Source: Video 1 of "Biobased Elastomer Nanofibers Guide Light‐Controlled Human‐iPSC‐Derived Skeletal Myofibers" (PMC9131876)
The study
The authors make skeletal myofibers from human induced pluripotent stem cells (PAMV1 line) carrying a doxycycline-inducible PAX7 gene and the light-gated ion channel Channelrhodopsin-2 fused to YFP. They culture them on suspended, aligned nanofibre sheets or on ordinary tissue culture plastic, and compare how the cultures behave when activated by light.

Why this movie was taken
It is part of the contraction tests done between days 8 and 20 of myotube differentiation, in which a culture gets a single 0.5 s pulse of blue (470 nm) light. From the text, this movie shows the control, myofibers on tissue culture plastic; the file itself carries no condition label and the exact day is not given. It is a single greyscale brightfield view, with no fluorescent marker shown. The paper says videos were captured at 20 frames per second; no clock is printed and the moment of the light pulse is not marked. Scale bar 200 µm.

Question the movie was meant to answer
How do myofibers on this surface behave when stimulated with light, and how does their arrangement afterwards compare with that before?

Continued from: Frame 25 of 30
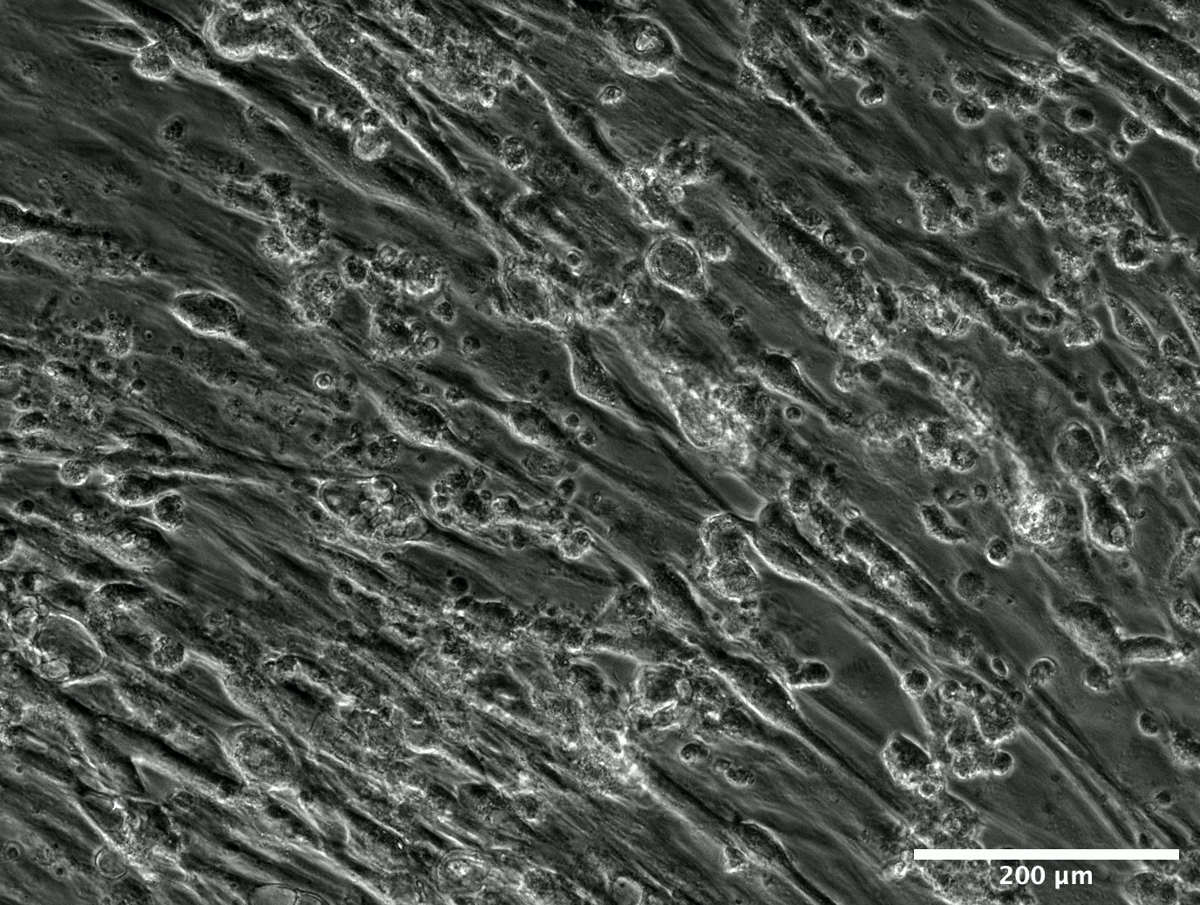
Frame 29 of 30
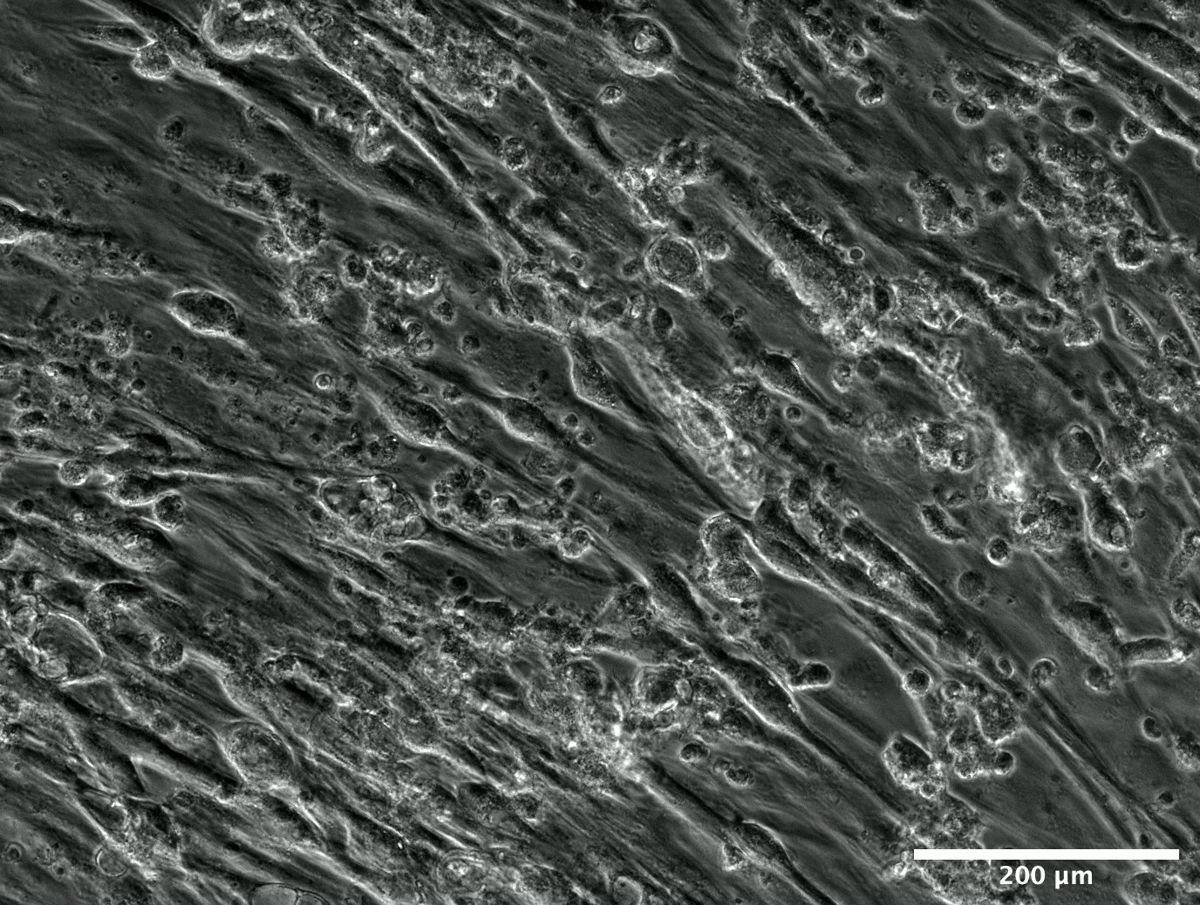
The first thick fibre is now partly re-lengthening and held tissue keeps relaxing, while tissue at the right still recoils. The thick fibre's soft, grainy end advances roughly another 25-30 µm along the fibre axis, closing the gap to the junction cells as the band narrows. That directed lengthening favours relaxation, or settling of a floating end, over simple leakage, and it revises my view that little would re-stretch it. Many still-attached fibres slide back over the same frames, which supports falling force as a shared cause. Falling calcium and detaching myosin could let passive elasticity unfold the fibre, but membrane damage is not excluded. It overlaps the cells near the junction out of focus, which does not show reattachment.

At the right, the bright knot withdraws about 30 µm, leaving a grainy cell cluster in place, so its tether still pulls while weakly held cells stay on the layer. The long fibre and the lower-edge fibre retract less than 10 µm more. The held tissue stops well short of its starting positions, so parts of the culture end in a changed arrangement, with the light pulse still only the presumed trigger.

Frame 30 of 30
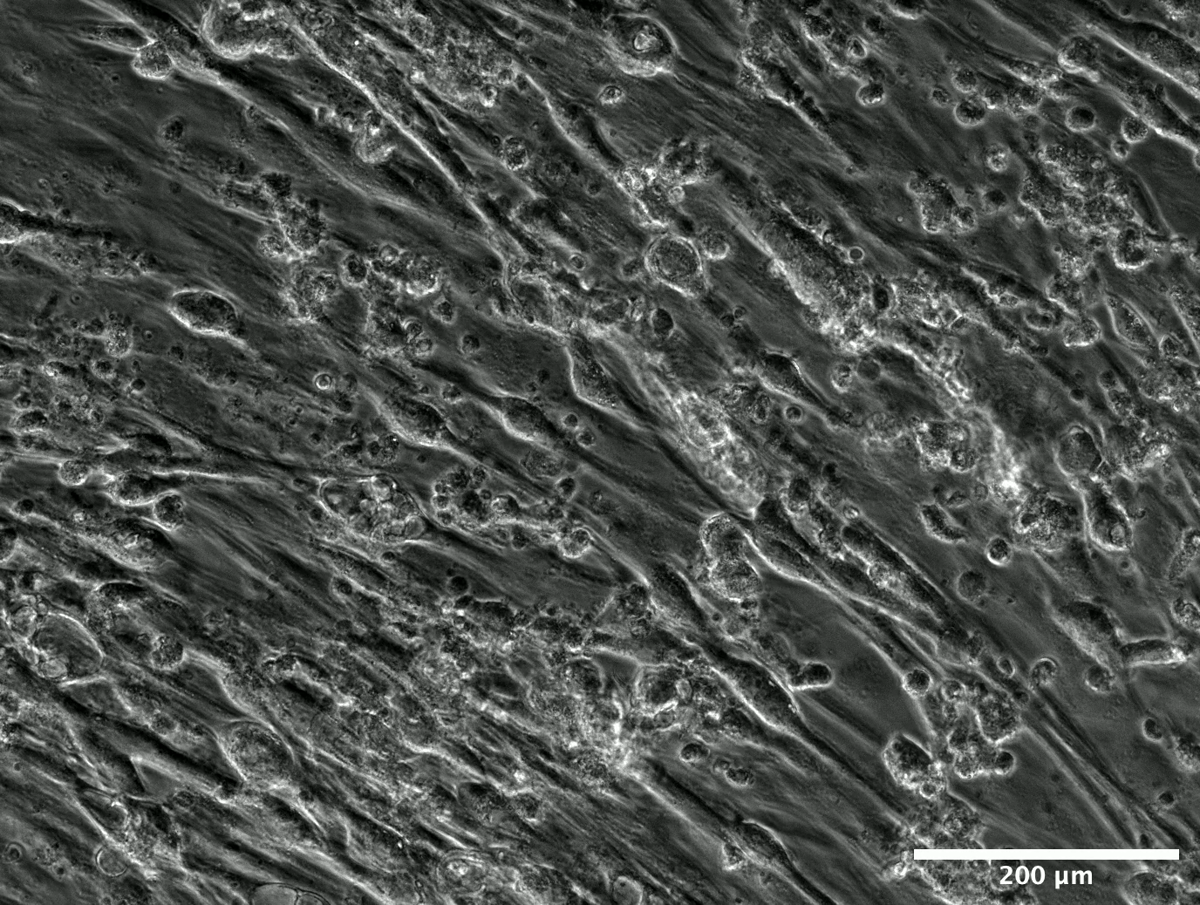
The culture has nearly settled, without regaining its starting arrangement. The first thick fibre's soft end advances at most a few micrometres and looks slightly fuller and better defined beside the junction cells, so its re-lengthening has almost stopped. That fits relaxation or settling of a floating end that is running out of travel. The fibre lies against those cells, but contact does not show that a load-bearing adhesion has re-formed. At the right, the knot shifts only a few micrometres, so its recoil is nearly spent while its tether persists. Held fibres are almost still, typically having recovered only about a quarter of their peak shift.

Across the movie, strong shortening outlasted several end attachments, probably because the rigid plastic could not share the strain; contractile myofibers are known to detach from rigid plates in other 2D cultures (PMC10478173). The fibres that failed end displaced or bunched up, while flatter cells beneath them largely remained in place, suggesting failure mainly between fibre and underlying layer. Sustained contracture or membrane injury could have contributed locally, and light remains the presumed trigger.

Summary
Myofibers turn membrane depolarization into calcium release and actomyosin shortening. Channelrhodopsin-2 lets light replace the nerve, and end attachments must bear the force because plastic does not yield. No clock is shown, and doubled steps into frames 14 and 27 suggest missing frames, so times are frame numbers. At the stated 20 frames per second the whole clip would last about 1.5 s.

Fibres lay extended at frame 1, and most that moved started together by frames 3-4. The lower-edge fibre's end came free by about frame 7, and by frame 9 the thick lower-right fibre had pulled free of its end cluster. The thick fibre recoiled over 150 µm by frame 14, then slowed. A slender right-hand fibre failed over frames 10-12, and its released end recoiled into a knot tethered to the long fibre above, which shortened through frame 25. Held tissue reached its peak shift around frames 18-20 and then partly slid back, mostly over frames 21-29. The thick fibre partly re-lengthened from about frame 23, and movement nearly stopped by frame 30. Flatter cells beneath mostly stayed in place, so the fibre-to-layer bond probably failed first.

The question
The movie answers the question partly. Fibres on this surface shorten strongly, and some tear from their end attachments, lift and collapse toward whatever still holds (frames 7-21). The arrangement afterwards clearly differs: comparing frames 1 and 30, the thick, slender and lower-edge fibres no longer span their original paths, and the long right-hand fibre is shorter and grainier. Many other fibres keep roughly their position, but displaced held tissue typically recovers only about a quarter of its peak shift.

The trigger is not shown, because the pulse is unmarked and there is no unstimulated control; the near-simultaneous start fits it. The condition is known only from the text. In the paper's other movie, presumably the nanofibre sheet, tissue also starts together, recovers about 60% of its shift, and shows no obvious fibre tearing away. Other work reports that contractile myofibers detach from rigid plates in 2D culture (PMC10478173). One field and one contraction of each cannot show how often this happens, or that plastic alone is the cause.

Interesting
First, held tissue relaxes while freed fibres are still recoiling. A round body near the upper centre moves about 18 µm by frame 17, then returns roughly a third of the way by frame 25. A cell clump dragged by the long fibre also springs back once the fibre slides off it. Falling force and release by a neighbour could both contribute; I am confident of the motion, less of the cause. Tracking with calcium imaging would separate these.

Second, the detached thick fibre lengthens late, by about 50 µm, alongside that relaxation. Relaxation, passive unfolding, settling or membrane damage could explain it. The shared timing favours relaxation, with low to moderate confidence. Calcium imaging, a membrane-impermeant dye and focal stacks would help.

Third, the fibres detach while underlying cells stay, and released fibres keep thin tethers. The thick fibre even slides across a round cell that remains fixed. The weak plane is therefore probably between fibre and layer, which I hold with moderate confidence. Staining for laminin, integrins and dystroglycan before and after, plus blebbistatin to block contraction, would test it.

